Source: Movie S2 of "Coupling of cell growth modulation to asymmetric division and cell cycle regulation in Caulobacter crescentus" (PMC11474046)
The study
The authors use time-lapse microscopy to follow single cells of Caulobacter crescentus, a bacterium that divides asymmetrically into a smaller, motile swarmer daughter and a larger stalked daughter with a thin polar appendage (the stalk). They measure cell size over time in both daughter types and compare growth through the cell cycle.

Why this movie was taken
It illustrates the imaging method, with several wild-type cells (strain CB15N) in one field. Cells are on a 0.3% agarose pad (softer than the usual 1%) made with peptone-yeast extract (PYE) medium, at 30 °C. Single panel, phase contrast: cells appear dark on a grey background; there is no fluorescent marker. Frames are 1.5 min apart; the printed clock runs from 0 to 210 min (141 frames). Scale bar 2 µm.

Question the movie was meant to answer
How do individual cells grow and divide on a low-agarose pad, and what do the two daughters do around and after each division?

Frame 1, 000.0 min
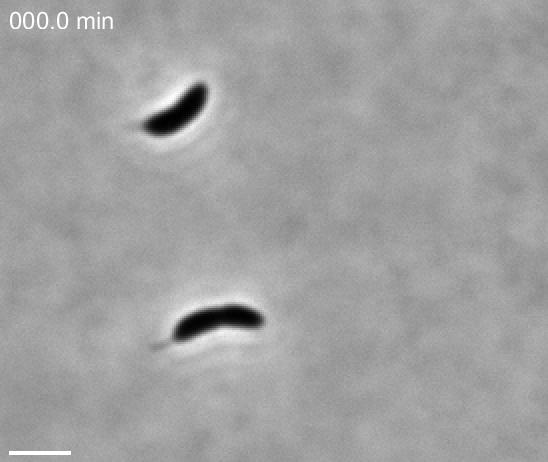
Two *Caulobacter* cells are at different points in the same asymmetric cycle, and both carry a stalk, so both have already left the swarmer stage. The upper cell is a short crescent of about 2.5 µm with a faint projection at one pole, probably a short stalk. The lower cell is about 3 µm long with a clearer stalk of nearly 1 µm, so it is probably nearer division; a slight narrowing near its middle may be early constriction, but one frame cannot settle that.

The stalk is a thin extension of the cell envelope that marks the old pole. From other work, the opposite pole builds a flagellum and pili before division, FtsZ directs inward wall synthesis slightly nearer that new pole, and the crescentin filament maintains the curve. Division then yields a larger stalked cell that can restart DNA replication almost at once, and a smaller swarmer that must first shed its flagellum and differentiate, a switch governed by CtrA.

Phase contrast reports cell outline and mass but not these proteins. The experiment asks how each daughter elongates through its cycle. The soft, nutrient-rich pad should confine cells less, which may let new swarmers move away. No division has yet occurred.

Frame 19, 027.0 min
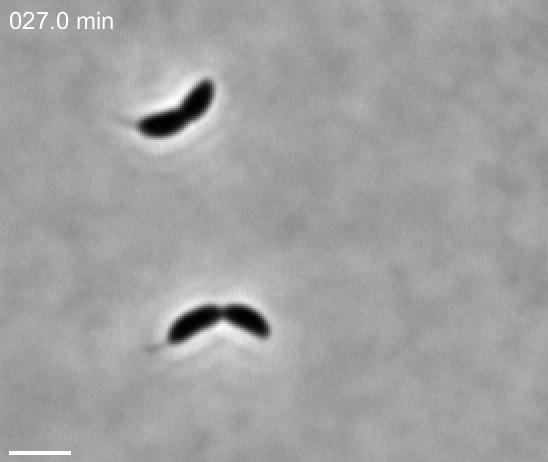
The lower cell is almost through cytokinesis, and the upper one is starting it. The slight narrowing suspected in the lower cell was a real constriction: it deepens steadily to a thin bridge while the cell lengthens to roughly 3.6 µm along its arc, so growth continues during division. Each half is tapering into a new pole, and the cell bends more sharply at the weakening waist. The stalked half is longer (about 1.9 versus 1.6 µm), so the size asymmetry is set before separation.

In *Caulobacter*, FtsZ recruits the FtsW/FtsI enzymes that build wall inward, and Tol-Pal helps draw in the outer membrane. The cytoplasm is usually sealed before the daughters part, letting CtrA activity diverge; phase contrast cannot show whether that has happened here.

The upper cell extends from about 2.5 to 2.9 µm and gains a waist, first clear on its inner curve. Its polar projection is now clearer, supporting a stalk, though focus could contribute. Neither pair has separated.

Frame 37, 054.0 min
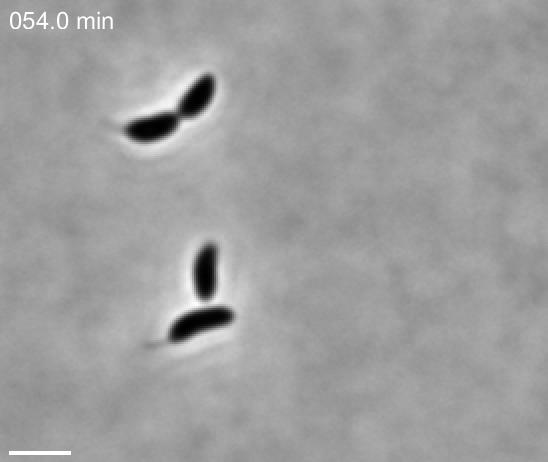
The lower cell has completed division, and its daughters now behave differently. The thin bridge holds through 37.5 min; by 39.0 min the swarmer is nearly 10 µm from its sibling (centre to centre) and has turned, and 90 s later it is back within about 4 µm. It then comes alongside its sibling, tilts partly out of focus, and by 54.0 min stands end-on against the sibling's other flank. A freshly released flagellum probably drives this, but a loose cell could also diffuse about 10 µm in 90 s, so distance alone does not prove swimming. Either way, passable fluid extends well beyond the cells on this soft pad. The stalked daughter stays put, which argues against general flow. CB15N lacks a functional holdfast, so contact with the pad probably retains it.

The stalked daughter lengthens only slightly in its first 15 min, from about 2.2 to 2.3 µm, with no clear growth pause. The swarmer reaches roughly 1.8 µm, but its tilting makes its growth harder to judge.

The upper cell elongates to about 3.5 µm while its waist narrows to a thin bridge; it remains joined, with the stalked half only slightly longer.

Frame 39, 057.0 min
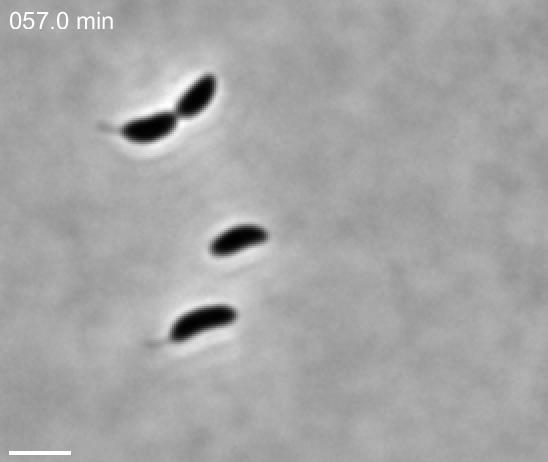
The new swarmer is still mobile, but it moves in bursts. By 55.5 min it has left its sibling's flank, shifting about 1.5 µm and turning by roughly 60–70°; by 57.0 min it has hardly moved again and lies flat, its crescent in view, about 2.9 µm from its sibling centre to centre. In liquid, *Caulobacter* swarmers swim tens of micrometres per second, so this is not sustained free swimming. A loose cell should also diffuse visibly in 90 s, so the pause suggests that the pad, or perhaps pili, is holding it. A brief flagellar push probably freed it, although thermal motion could have contributed. Its stop does not show that it has shed its flagellum.

The swarmer, now flat, measures about 1.9–2.0 µm, and its sibling remains near 2.3 µm; three minutes is too short to resolve growth. The upper pair is still joined by its thin bridge, and its stalk is now clearer, probably from better focus or orientation rather than sudden lengthening.

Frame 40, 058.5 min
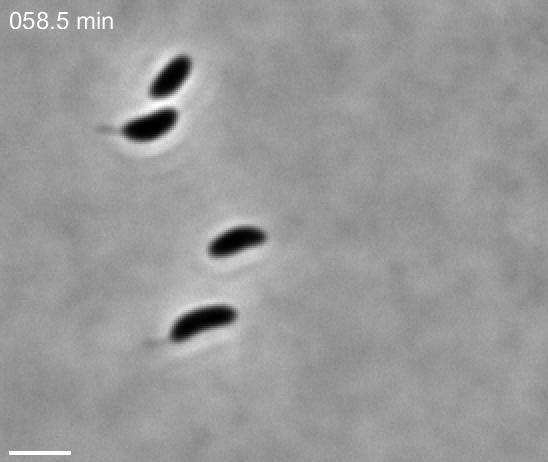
The upper cell has now completed division, so both original cells have produced a stalked daughter and a swarmer. Its thin bridge was still intact at 57.0 min; within 90 s it has broken, and the swarmer has moved about 1 µm with little rotation, so that its newly made pole now faces its sibling's flank. The final break is therefore quick compared with the slow constriction that led to it. Envelope enzymes probably cut the last shared wall, while flagellar thrust or elastic recoil could help snap the link; one frame interval cannot separate these.

Both new poles look blunter than the tapered ends beside the bridge, probably because turgor rounds the freed caps, though cell tilt may contribute. The stalked daughter stays in place and is about 1.9 µm long versus 1.7 µm for the swarmer, a mild asymmetry at birth.

The earlier swarmer remains nearly still, which supports its being held by the pad. Its stalked sibling shows no resolvable change.

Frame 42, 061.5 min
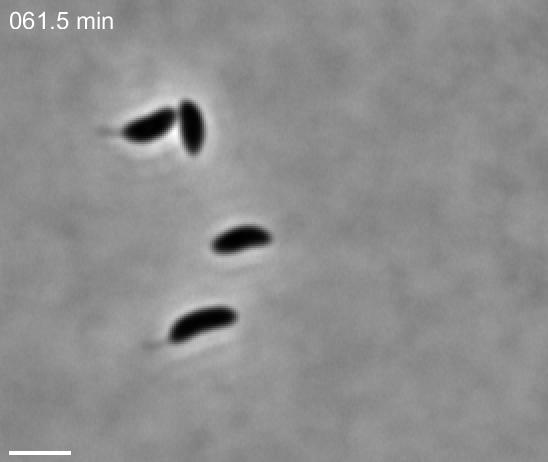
The second swarmer now also moves in bursts. It holds the same position and orientation until 60.0 min, then within 90 s shifts about 1.8 µm and turns by at least 50°, ending with its flank against or very near its stalked sibling's new pole. Because the division bridge had already broken, elastic recoil cannot easily explain this second move. A burst of flagellar thrust is more likely, after brief retention by the pad or by pili. A thermal or fluid-driven slip after release remains possible. Its turn hides which pole leads.

Both swarmers have come back alongside their siblings, the older one after first travelling nearly 10 µm away, so the return is not explained by a fluid pocket confined to the cells' immediate surroundings; contact with the neighbouring cell may simply slow a loose swarmer, which is a guess. The new contact is not re-fusion.

The stalked daughters keep their positions, so the field did not flow. The older swarmer creeps only about 0.15 µm and turns a few degrees, so it is loosely held rather than firmly anchored. Three minutes is too short to resolve growth in any cell.

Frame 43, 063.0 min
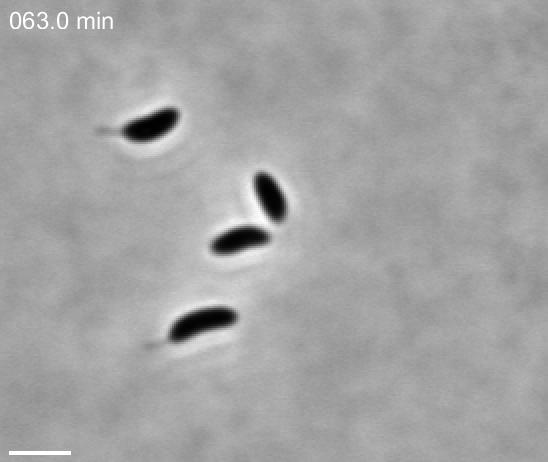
The second swarmer has left its stalked sibling and crossed to the older swarmer. In 90 s its centre moves about 3.4 µm, while its long axis turns only about 15°, and one pole stops close to a pole of the older swarmer. The stalked sibling did not shift as it left and its new pole is now clear, so the contact at 61.5 min was only temporary.

Stalked and older swarmer cells barely move, which argues against field-wide flow. Flagellar swimming is plausible, but a loose cell of this size could also diffuse this far in 90 s, so distance alone cannot identify the force. The swarmer's path between frames is unseen, and its symmetrical outline hides whether it flipped.

The route must have been passable, so the fluid probably extends as a thin layer between the two families rather than forming separate pockets. The swarmer's straighter outline probably means it has rolled, putting its curve out of view. Growth is not resolvable over 90 s.

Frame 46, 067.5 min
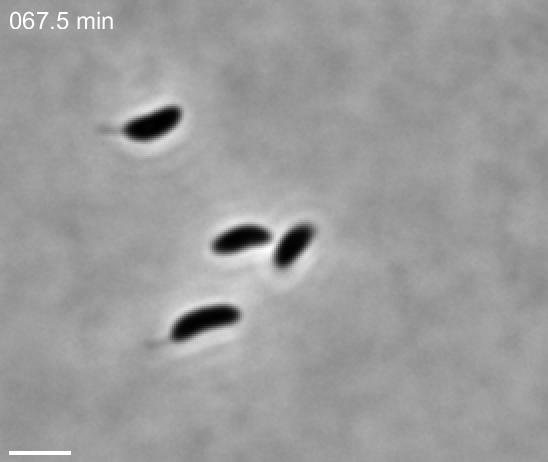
The second swarmer works its way around the older swarmer's pole, slowly at first and then abruptly. It moves only about 0.2 µm by 64.5 min, then swings nearly 30° by 66.0 min, so that its side lies close against the older cell near that pole. In the last 90 s it shifts about 1.2 µm and its axis changes by nearly a right angle, leaving its flank facing the same pole. Free diffusion would normally carry a cell of this size farther and randomise its orientation within each 90 s, so the pad, surface contact or perhaps pili probably restrain it. Intermittent flagellar thrust against these restraints is plausible, but swimming cannot be separated from thermal slipping at this sampling.

The older swarmer hardly shifts despite this close encounter, which suggests firmer retention than its earlier creep implied. Both stalked daughters stay in place, with no clear growth or constriction in 4.5 min.

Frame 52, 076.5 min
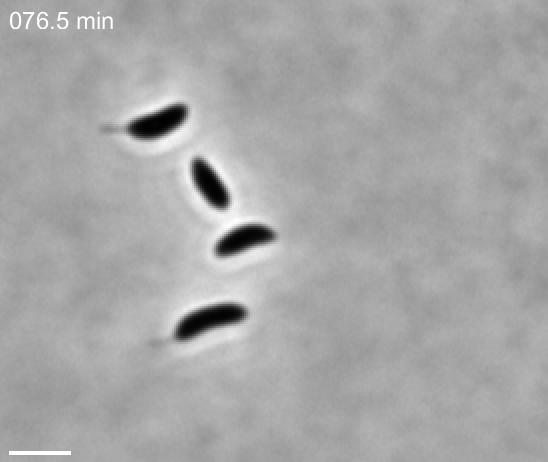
The second swarmer stays loosely held at the older swarmer's pole for most of this interval, then breaks away toward its stalked sibling. It mainly rocks in place until 72.0 min, swings about 25° upright by 73.5 min and slips about 0.7 µm along the older cell's pole by 75.0 min. In the next 90 s it moves about 3.3 µm, stopping between its sibling and the older swarmer. This return supports a continuous fluid layer. Intermittent flagellar thrust is plausible, but release followed by diffusion fits as well.

The older swarmer, born 36–40 min ago, keeps its place apart from a small turn and the slight drift shared with the stalked cells. Immobility would suit a cell losing its flagellum, but it settled soon after birth and shows no stalk, so differentiation remains unproven.

Both stalked daughters are slightly longer, now about 2.1 and 2.5 µm, a steady gain. The older swarmer shows no such trend: its length is unchanged from 57.0 to 75.0 min, and its small rise at 76.5 min comes with a turn that could alter its outline. The stalked type therefore clearly elongates faster at this stage. None shows a clear constriction.

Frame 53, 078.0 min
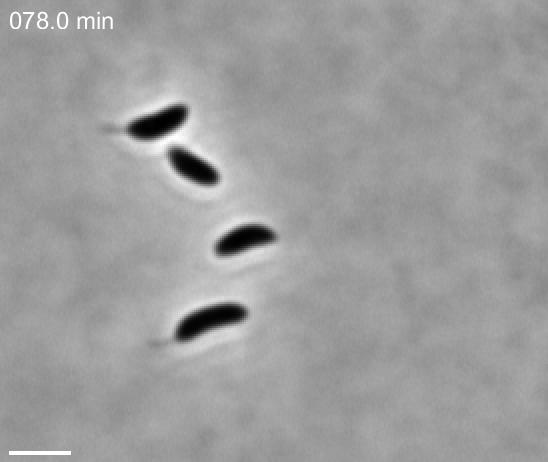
The second swarmer, about 20 minutes after birth, continues back to its stalked sibling, but much less freely than in its previous jump. Over 90 s its centre moves only about 0.8 µm and its long axis turns roughly 25°, bringing one pole close to the sibling's convex flank. A loose cell would probably wander farther and lose its orientation, so the pad, nearby surfaces or perhaps pili again seem to restrain it. A weak flagellar push or a thermal slip could explain the step; this pair of frames cannot separate them.

One side of the swarmer now bulges while the other is straighter, so it has probably rolled slightly and brought some of its curve into view. That roll makes its length, near 1.9 µm, a poor measure of growth.

The stalked daughters and the older swarmer stay in place, so the movement belongs to this one cell. None of the four shows a clear constriction, and 90 s is too short to resolve elongation.

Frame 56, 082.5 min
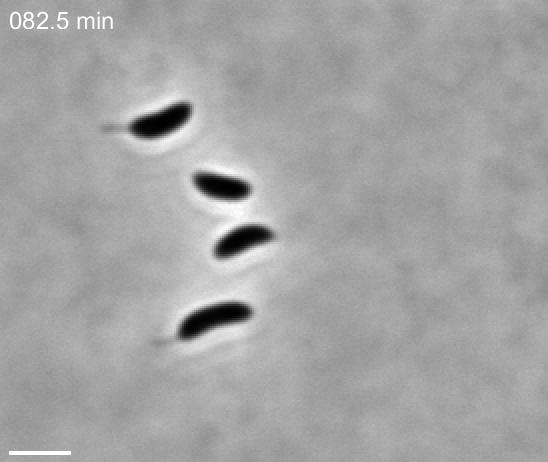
The second swarmer, about 24 min after birth, again alternates between being held and slipping free. Until 81.0 min it stays beside its stalked sibling, shifting about 0.3 µm while its axis turns by 15–20°. In the next 90 s it moves about 1.4 µm toward the older swarmer and stops close to its convex flank, keeping almost the same orientation. The small steps and retained orientation again indicate restraint by the pad or nearby surfaces. A brief flagellar push could have freed it, but a thermal slip fits too. Its continued excursions show that it has not settled, not that its flagellum is still working.

The older swarmer, 42–46 min old, only turns a few degrees. One pole tapers to a small point, which could be the start of a stalk and fits the known timing of differentiation, although a tapered or tilted pole would look similar.

Neither stalked daughter shows a constriction, and any elongation is within measurement error.

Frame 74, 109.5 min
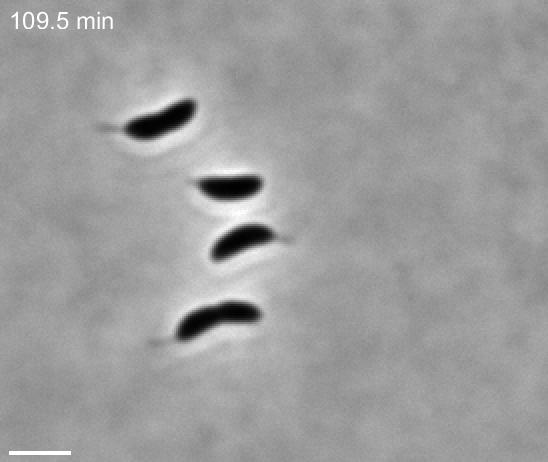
Both swarmers are becoming stalked cells while their stalked siblings grow toward another division. The pointed pole of the older swarmer was indeed a nascent stalk: a thin projection is faint by 87.0 min, clear by 91.5 min, and about 0.6 µm long now, 69–73 min after birth. The second swarmer stays near the older one, only rocking and shifting slightly; its pole tapers and then carries a short projection by 105.0–109.5 min, about 50 min after birth. From other work, flagellar ejection and CtrA loss precede localized envelope synthesis at that same pole. Its quieting fits this, though flagellar loss is unseen.

The older stalked daughter reaches about 3.0 µm and gains a waist, subtle by 100.5 min and clear by 109.5 min, so FtsZ-directed constriction is probably under way. The younger reaches about 2.5 µm, with at most a hint of a waist. Both former swarmers gain less, roughly 0.1–0.2 µm, and show no constriction, consistent with their delayed cycle.

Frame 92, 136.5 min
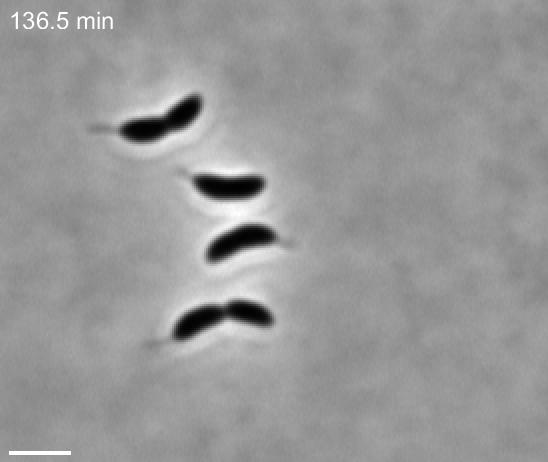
The two stalked daughters are now deep into their second observed constriction, while both former swarmers still elongate without a clear waist. The older stalked daughter lengthens from about 3.0 to 3.5 µm as its waist narrows to a thin bridge and its halves tilt apart. Its stalked half is again slightly longer, about 1.9 versus 1.7 µm. The younger grows from about 2.5 to 3.0 µm; its hint of a waist becomes a clear constriction by about 123–127.5 min, then deepens. Septal wall synthesis is therefore probably adding to length. Neither pair has separated.

The sibling comparison is telling: the older swarmer, also 96–100 min old, is only about 2.5 µm long and unconstricted. Smaller birth size and the delay before DNA replication probably both contribute. The second swarmer reaches about 2.4 µm, and its stalk extends from a stub to roughly 0.6 µm, mostly by 123.0 min, confirming differentiation. Both keep their places, consistent with lost motility, although the pad could also be holding them.

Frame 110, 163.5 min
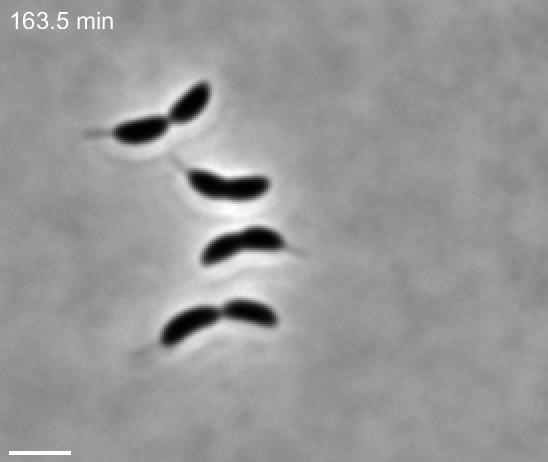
Both former swarmers have now begun dividing, completing the switch from motile cell to dividing stalked cell. The older reaches about 2.9 µm and the second about 2.8 µm; each gains a subtle waist by roughly 150–154.5 min that is clearer by 163.5 min, so FtsZ-directed wall synthesis is probably under way. Their elongation speeds up as the waists form, to about 15–17 nm/min, roughly double the rate before 130 min, as expected if growth is being concentrated at midcell. They were then about 92–117 min old, whereas their stalked siblings first showed waists at about 60–70 min. That lag fits smaller birth size and delayed replication. The second swarmer's stalk also lengthens, to roughly 0.9 µm.

The stalked daughters keep elongating, to about 4.0 µm in the older pair and 3.5 µm in the younger, while their waists shrink to almost nothing. Both pairs stay aligned end to end, so separation is not shown. The older pair's junction has been thin for at least 27 min, more than twice as long as before its mother's division, and it is still thinning gradually. Late constriction itself is therefore slow in this cell; slow envelope cleavage, or retention by the pad after an unseen cut, could extend the delay further.

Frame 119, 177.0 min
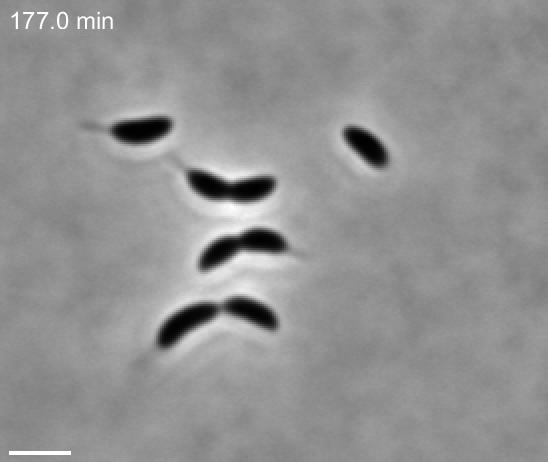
The younger stalked daughter completes its second observed division and releases a new swarmer, about 108–111 min after its own birth. The pair is still joined at 166.5 min, its swarmer half having turned nearly 10° further in 3 min; by 168.0 min the swarmer lies flat, apart from its sibling. It stays near its sibling's new pole until 171.0 min, shifting and turning between frames, moves about 1.4 µm farther by 172.5 min and about 0.7 and 1.1 µm in the next two intervals, then covers over 4 µm in the last 90 s, ending about 7 µm away. Intermittent flagellar thrust or diffusion after release could drive this. Its path again shows passable fluid beyond the cluster. The stalked sibling stays put.

The older stalked daughter's pair remains aligned about 138 min after birth. Its arms bend further and lengthen to roughly 4.3 µm in total, so both halves keep growing, while the junction thins further to a barely visible link. Constriction is thus slow in its last stage rather than arrested; pad retention after an unseen cut remains possible.

Both former swarmers reach about 3.0 µm as their waists deepen, so septal wall synthesis is probably continuing; neither has separated.

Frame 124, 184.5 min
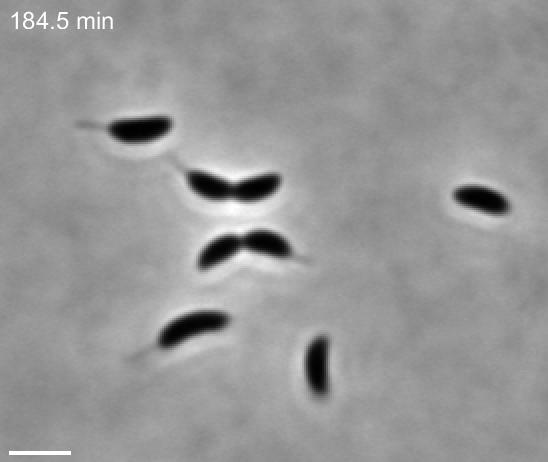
The older stalked daughter finally completes its second observed division, 144–147 min after its own birth. Its pair is intact at 183.0 min; 90 s later the swarmer has moved about 2.8 µm, turned by roughly 60°, and lies about 4.3 µm from its sibling (centre to centre). The stalked sibling keeps its stalked pole in place, but its freed new pole swings about 0.5 µm, turning the cell by about 15°. This relaxation suggests the junction still carried load, favouring slow final envelope cleavage over an earlier unseen cut, though a push from the departing swarmer could also swing it. Both cells grew while joined, so they separate large, at about 2.4–2.5 µm (stalked) and 2.0 µm (swarmer).

The younger family's swarmer again alternates between release and restraint: it moves and turns until 181.5 min, stays put until 183.0 min, then slips 1.3 µm with its orientation unchanged. Flagellar thrust or diffusion between brief attachments could explain this.

Both former swarmers lengthen to about 3.2 µm as their waists thin to narrow bridges; neither has visibly separated.

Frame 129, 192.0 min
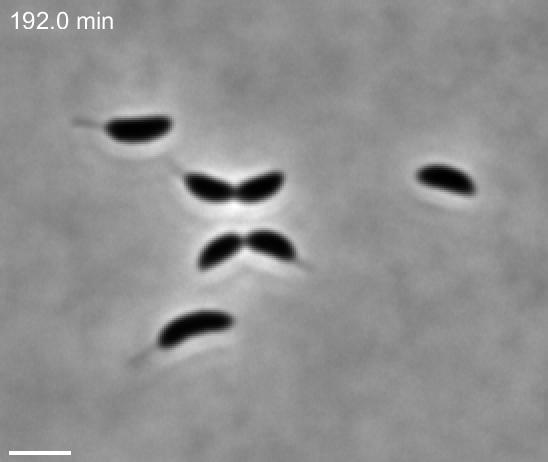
The swarmer newly released from the older family has left the imaged area, or possibly its focal plane, within 90 s, while the younger family's swarmer is soon held again. At 184.5 min the first lies about 3 µm from the nearest field edge; by 186.0 min it is gone, and it is not seen again by 192.0 min. Flagellar swimming would cover that distance easily, but diffusion could too. The other shifts about 1.1 µm by 186.0 min, then moves only about 0.2 µm back and forth while its outline changes between straighter and more curved, so it is probably rolling about its long axis under loose restraint. Identities assume the shorter displacement.

Both former swarmers remain joined to their daughters, lengthening to about 3.3–3.4 µm as their bridges thin further. At about 153–155 and 134 min old, each has now outlasted its stalked sibling's cycle (144–147 and 108–111 min), consistent with the swarmer's later start. Both stalked daughters keep elongating, by roughly 0.1 µm, with no evident post-division pause, although that gain is near the measurement limit.

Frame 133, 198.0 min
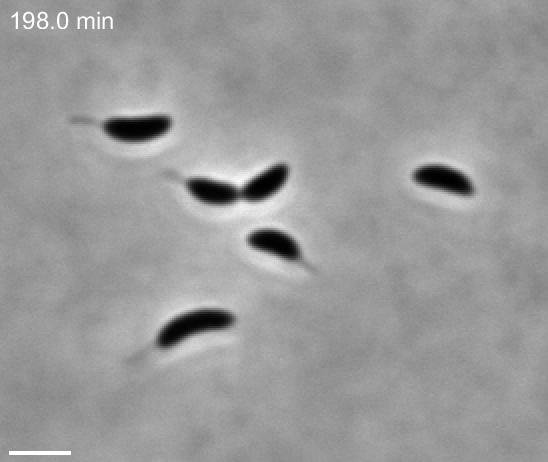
The older former swarmer completes its first division at about 156–159 min of age, so one motile-born cell has now gone through its whole cycle in view: motility, stalk building, growth, constriction and release of its own swarmer. The junction holds through 195.0 min. By 196.5 min a loose cell, almost certainly the new swarmer, has moved about 2.7 µm to lie beside the older stalked daughter's convex flank, about 4.3 µm from its own sibling, and by 198.0 min it is gone. It was about 5 µm from the nearest field edge, so it swam or diffused out of view or left focus. The stalked half barely shifts, and it is slightly the longer of the two at birth, about 1.8 versus 1.7 µm. This cycle outlasts the stalked sibling's 144–147 min only modestly, perhaps because that sibling's late constriction and final cleavage were so slow.

The second former swarmer, about 140 min old, remains joined to its daughter, but its swarmer half tilts roughly 10° further, suggesting a more flexible junction. The younger family's swarmer, now 30–32 min old, stays put without a visible stalk. Neither stalked daughter shows a clear waist.

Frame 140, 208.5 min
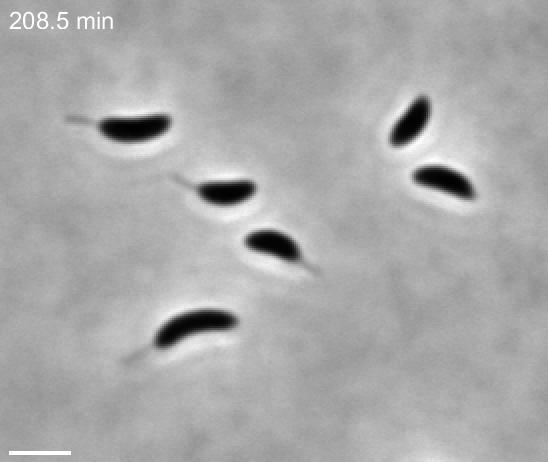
The second former swarmer completes its first division at about 149–152 min of age, so all four daughters from the first two divisions have now divided. The pair barely changes until 205.5 min. By 207.0 min, still touching pole to pole, the swarmer half turns more upright and shifts about 0.5 µm, and the stalked half follows by about 0.4 µm. That joint movement suggests the residual bridge still carried load, perhaps from the swarmer's flagellum, though slippage on the pad is possible. By 208.5 min the swarmer has moved a further 4.5 µm or so, to about 6.4 µm from its sibling and beside the younger family's earlier swarmer, assuming the nearest cell is the same one. The stalked half stays displaced, so only the pad had been holding it loosely.

This cycle exceeds its stalked sibling's by about 40 min, consistent with swarmer differentiation and smaller birth size.

Both stalked daughters lengthen by roughly 0.15–0.2 µm without a clear waist. The earlier swarmer, 40–42 min old, gains about 0.1 µm while stationary and still shows no definite stalk.

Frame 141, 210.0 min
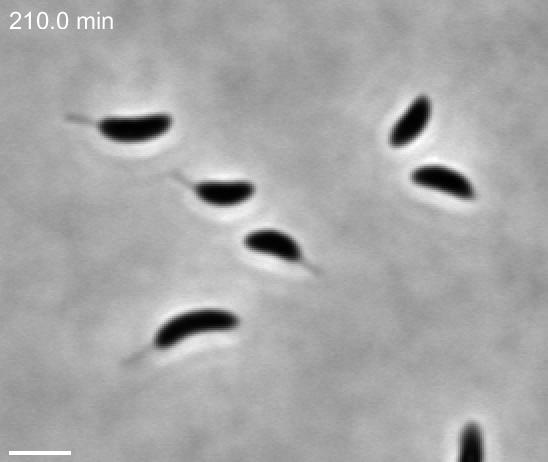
A loose cell has come into the field at its edge, while the swarmer released from the second former swarmer is already held. The arrival was already just outside at 208.5 min, when the bright phase halo of an unseen cell lit the same edge; if that is the same cell, it has shifted sideways by about 1.7 µm as well as moving inward. About 1.2 µm of it is visible, and no stalk shows on its exposed pole. It could be one of the two swarmers that vanished earlier or a cell from outside; swimming or diffusion could have carried it. Either way, the passable fluid probably extends beyond this field.

The newest swarmer and the younger family's earlier one keep both position and orientation, so restraint can follow release within 3 min, well before stalk growth. Stillness therefore does not by itself indicate differentiation. One of the pair has a sharply tapered pole, possibly a nascent stalk if it is the earlier swarmer, now about 42–44 min old, but tilt could mimic this.

The stalked cell that has just divided slips about 0.1 µm, again suggesting loose retention. The other stalked cells stay put; growth is unresolvable over 90 s, and no new constriction is clear as the movie ends.

